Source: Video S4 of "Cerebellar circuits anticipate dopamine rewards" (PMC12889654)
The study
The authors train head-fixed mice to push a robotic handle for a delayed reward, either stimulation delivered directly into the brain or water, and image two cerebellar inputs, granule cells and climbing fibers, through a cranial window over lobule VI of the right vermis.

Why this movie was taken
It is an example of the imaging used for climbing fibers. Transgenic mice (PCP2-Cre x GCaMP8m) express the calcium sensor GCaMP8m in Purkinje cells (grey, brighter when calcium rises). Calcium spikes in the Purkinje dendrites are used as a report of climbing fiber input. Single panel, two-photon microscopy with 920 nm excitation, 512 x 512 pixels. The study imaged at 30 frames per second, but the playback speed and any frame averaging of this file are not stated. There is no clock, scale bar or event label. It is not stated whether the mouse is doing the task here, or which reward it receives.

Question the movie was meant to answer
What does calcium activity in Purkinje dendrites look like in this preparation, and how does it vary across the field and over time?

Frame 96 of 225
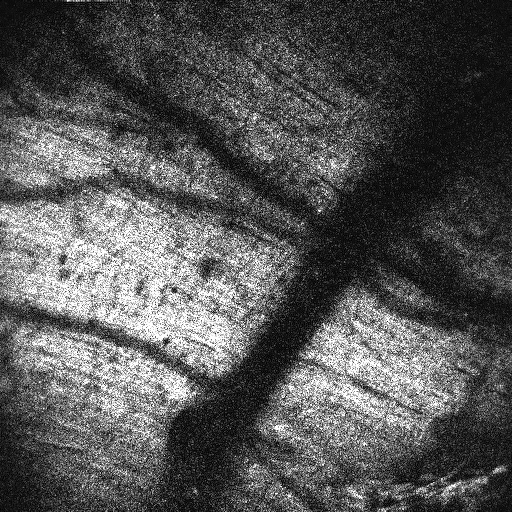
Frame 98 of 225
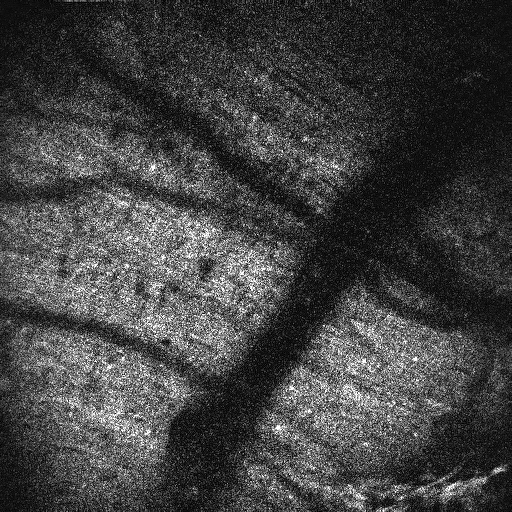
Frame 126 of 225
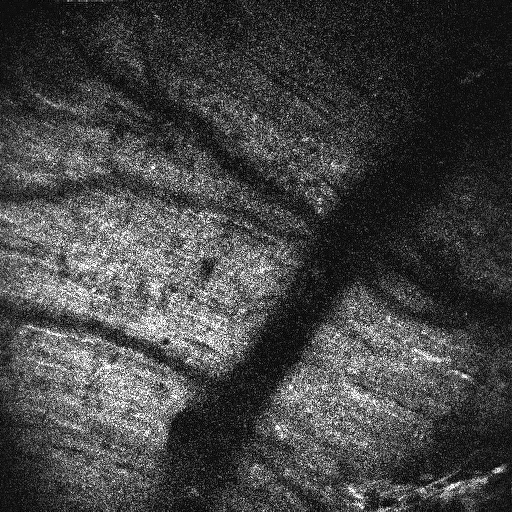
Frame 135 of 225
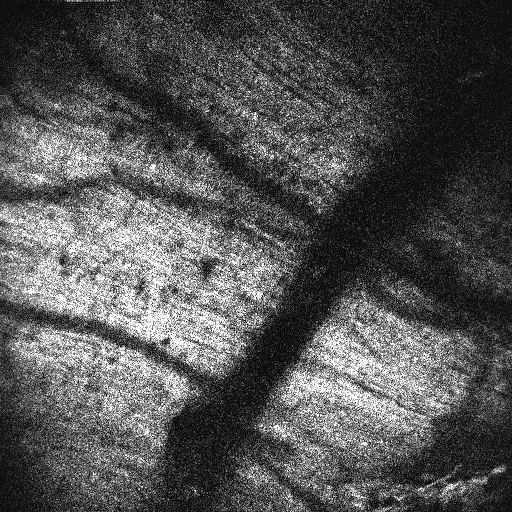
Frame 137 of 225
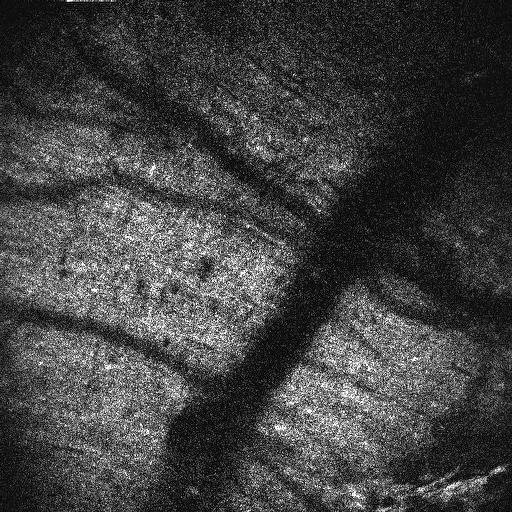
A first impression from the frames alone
Dendrites on the same strip axis fire separately on the two sides of the trunk. Seen: at frame 103 the main sheet is bright while the far strips gain little; at frames 109 and 141 the far strips nearest their side vessel are brighter while the main sheet is dim. Followed along their own direction, the far strips run roughly back into the main sheet. Known: climbing fiber zones run parasagittally, so dendrites along one strip axis are expected to share input more than dendrites displaced sideways. Inference: input is also divided along the rostrocaudal axis here. One anatomical reason could be that the trunk, which crosses the strips nearly at right angles like a fissure, overlies a folding of the cortex, so that the two sides are different folia; this is not shown.

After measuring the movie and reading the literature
Climbing fiber strips change partners across a vessel
In one field of one mouse, cerebellar dendrites in line with each other fired together much less across a large vessel than along one side of it, although still partly together, while one strip beyond the vessel matched a strip displaced sideways on the near side better than the strip in line with it.

What cannot be tested comes first. There is one field in one mouse, no second movie of this kind, and no depth stack or band stain. Whether a fissure lies under the trunk, and whether the groups described are anatomical zones, is therefore unknown.

Purkinje dendrites in one parasagittal strip are expected to share climbing fiber input. The reader saw that strips in line with each other across a large vessel do not always brighten together. At frames 102-103 the main sheet is high and the facing strip low; at 141 the reverse holds. At 109 it is the middle and lower far strips that are bright, not the one beside the side vessel.

Over the whole movie the effect is consistent but partial. Correlation across the trunk is lower than along one side in 22 of 22 lanes, and in 72 of 72 tiles near the trunk at equal distance. At 90-130 px, six of six artificial cuts through the main sheet leave correlations of 0.58-0.75; the real trunk leaves 0.30. The drop holds in both halves of the movie. Yet in-line segments still correlate positively, up to 0.68 for the strip beside the side vessel, and 68% of main-sheet events have a partner there within a frame, against 32% by chance. Beyond 210 px the gap is only 0.09, and at projection angles shallower than the strips it is small. My earlier near-zero values came from setting aside bright frames; surrogates show that this step alone would produce them, so 'separately' is too strong.

The reader's idea that input is divided along the strip needs changing. The trunk is not a wall: the far strip beside the side vessel follows the top sheet, across the trunk and displaced by roughly 350-400 um, at r=0.9, higher than its in-line partner by 0.22 (0.15-0.31), in 37 of 37 tiles. This survives removal of stray light, and another vessel does not break correlation. The middle far strip has no good partner, which speaks against one uniform shift.

The best reading is that different, overlapping climbing fiber groups meet at the trunk and one reappears sideways. Anatomy offers a precedent in the lateral shift of molecular bands in lobule VIc. The nearest imaging study found bands crossing folia V and VI; lobule V work found sharp lateral clusters. The source text passages and the climbing fiber figures show no spatial analysis. I class it as a new case of a known kind, from a single field.

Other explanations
1. Fissure or separate folia under the trunk (the reader's idea). For: drop sits at the trunk, which crosses strips near 70 deg. Against it alone: top and R1 share r=0.9 across the same trunk. Sole cause 0.15; contributor about 0.4; untested.
2. Oblique or curved zones, so strips do not truly line up. For: upper border of the main cluster is tilted, top strips are steeper, and the raw gap is small at 10-15 deg. Against: at 18-25 deg, the measured axis, the raw gap is 0.18-0.22 and larger at steeper angles. 0.2; overlaps the preferred reading.
3. Distance decay alone. For: gap of 0.09 beyond 210 px. Against: 6 of 6 pseudo-cuts at matched 90-130 px keep 0.58-0.75 against 0.30. 0.03.
4. Vessel shadow or haemodynamics. Against: a different vessel separates main and lower sheets, r=0.90. 0.02.
5. Stray light, motion or detector artefact behind top-R1. Against: trunk and corner fluctuate 0.35-0.9 counts against 6.6-14 in top and R1; r=0.89 after regressing them; motion r at most 0.06. An earlier edge box on the trunk gave r=0.9 with top, probably tissue edge. 0.02.
6. Different imaging depth on each side. Not measurable. 0.03.

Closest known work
Nearest: PMC6518203 (opened at passages), imaging of vermal folia V and VI in anesthetized mice. Same: climbing fiber calcium in parasagittal bands over a wide field plus a widespread response. Differs: its bands cross both folia; here in-line segments partly decouple.
PMC3563085 (opened at passages): anatomy review; narrow climbing fiber bands, branching to mediolaterally separate compartments, lateral shift of aldolase C bands in lobule VIc. No activity.
PMC10492837 (opened at passages): lobule V clusters with sharp lateral borders and shared noise; passages read concern mediolateral distance.
PMC3411825 (opened at passages): co-activation against mediolateral distance, field 64 um along the strip.
PMC10531405 (opened at passages); PMC6844646 (abstract only): zones in Crus II.
Left as new: a measured drop in co-firing along the strip axis, with a laterally displaced match, in one awake-preparation field. Not found in the searches made, which cover only open papers by title and abstract.

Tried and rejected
Dropping the brightest 20% of frames gave cross-trunk values near zero (0.05-0.06). I withdraw this as evidence of independence: selecting low frames by both sides' sum lowers correlation by itself. Surrogates with raw r 0.3, 0.4 and 0.65 fall to 0.04, 0.09 and 0.28, and the data behave the same (main-R1 0.68 to 0.30; main-R2 0.39 to -0.08). The same caveat applies to the quiet values in the angle test and the step profile; the raw values and pseudo-cuts carry the claim.
Global regression forces negative cross-side values and is not used. Lags up to 3 frames: peak at zero. Single uniform lateral shift: not supported (R2). Tiles beyond the side vessel: too few and dim. Motion and stray light rejected. Frame time unknown: autocorrelation 0.44 at one frame, 0.03 at two, so subsampling or averaging is possible.

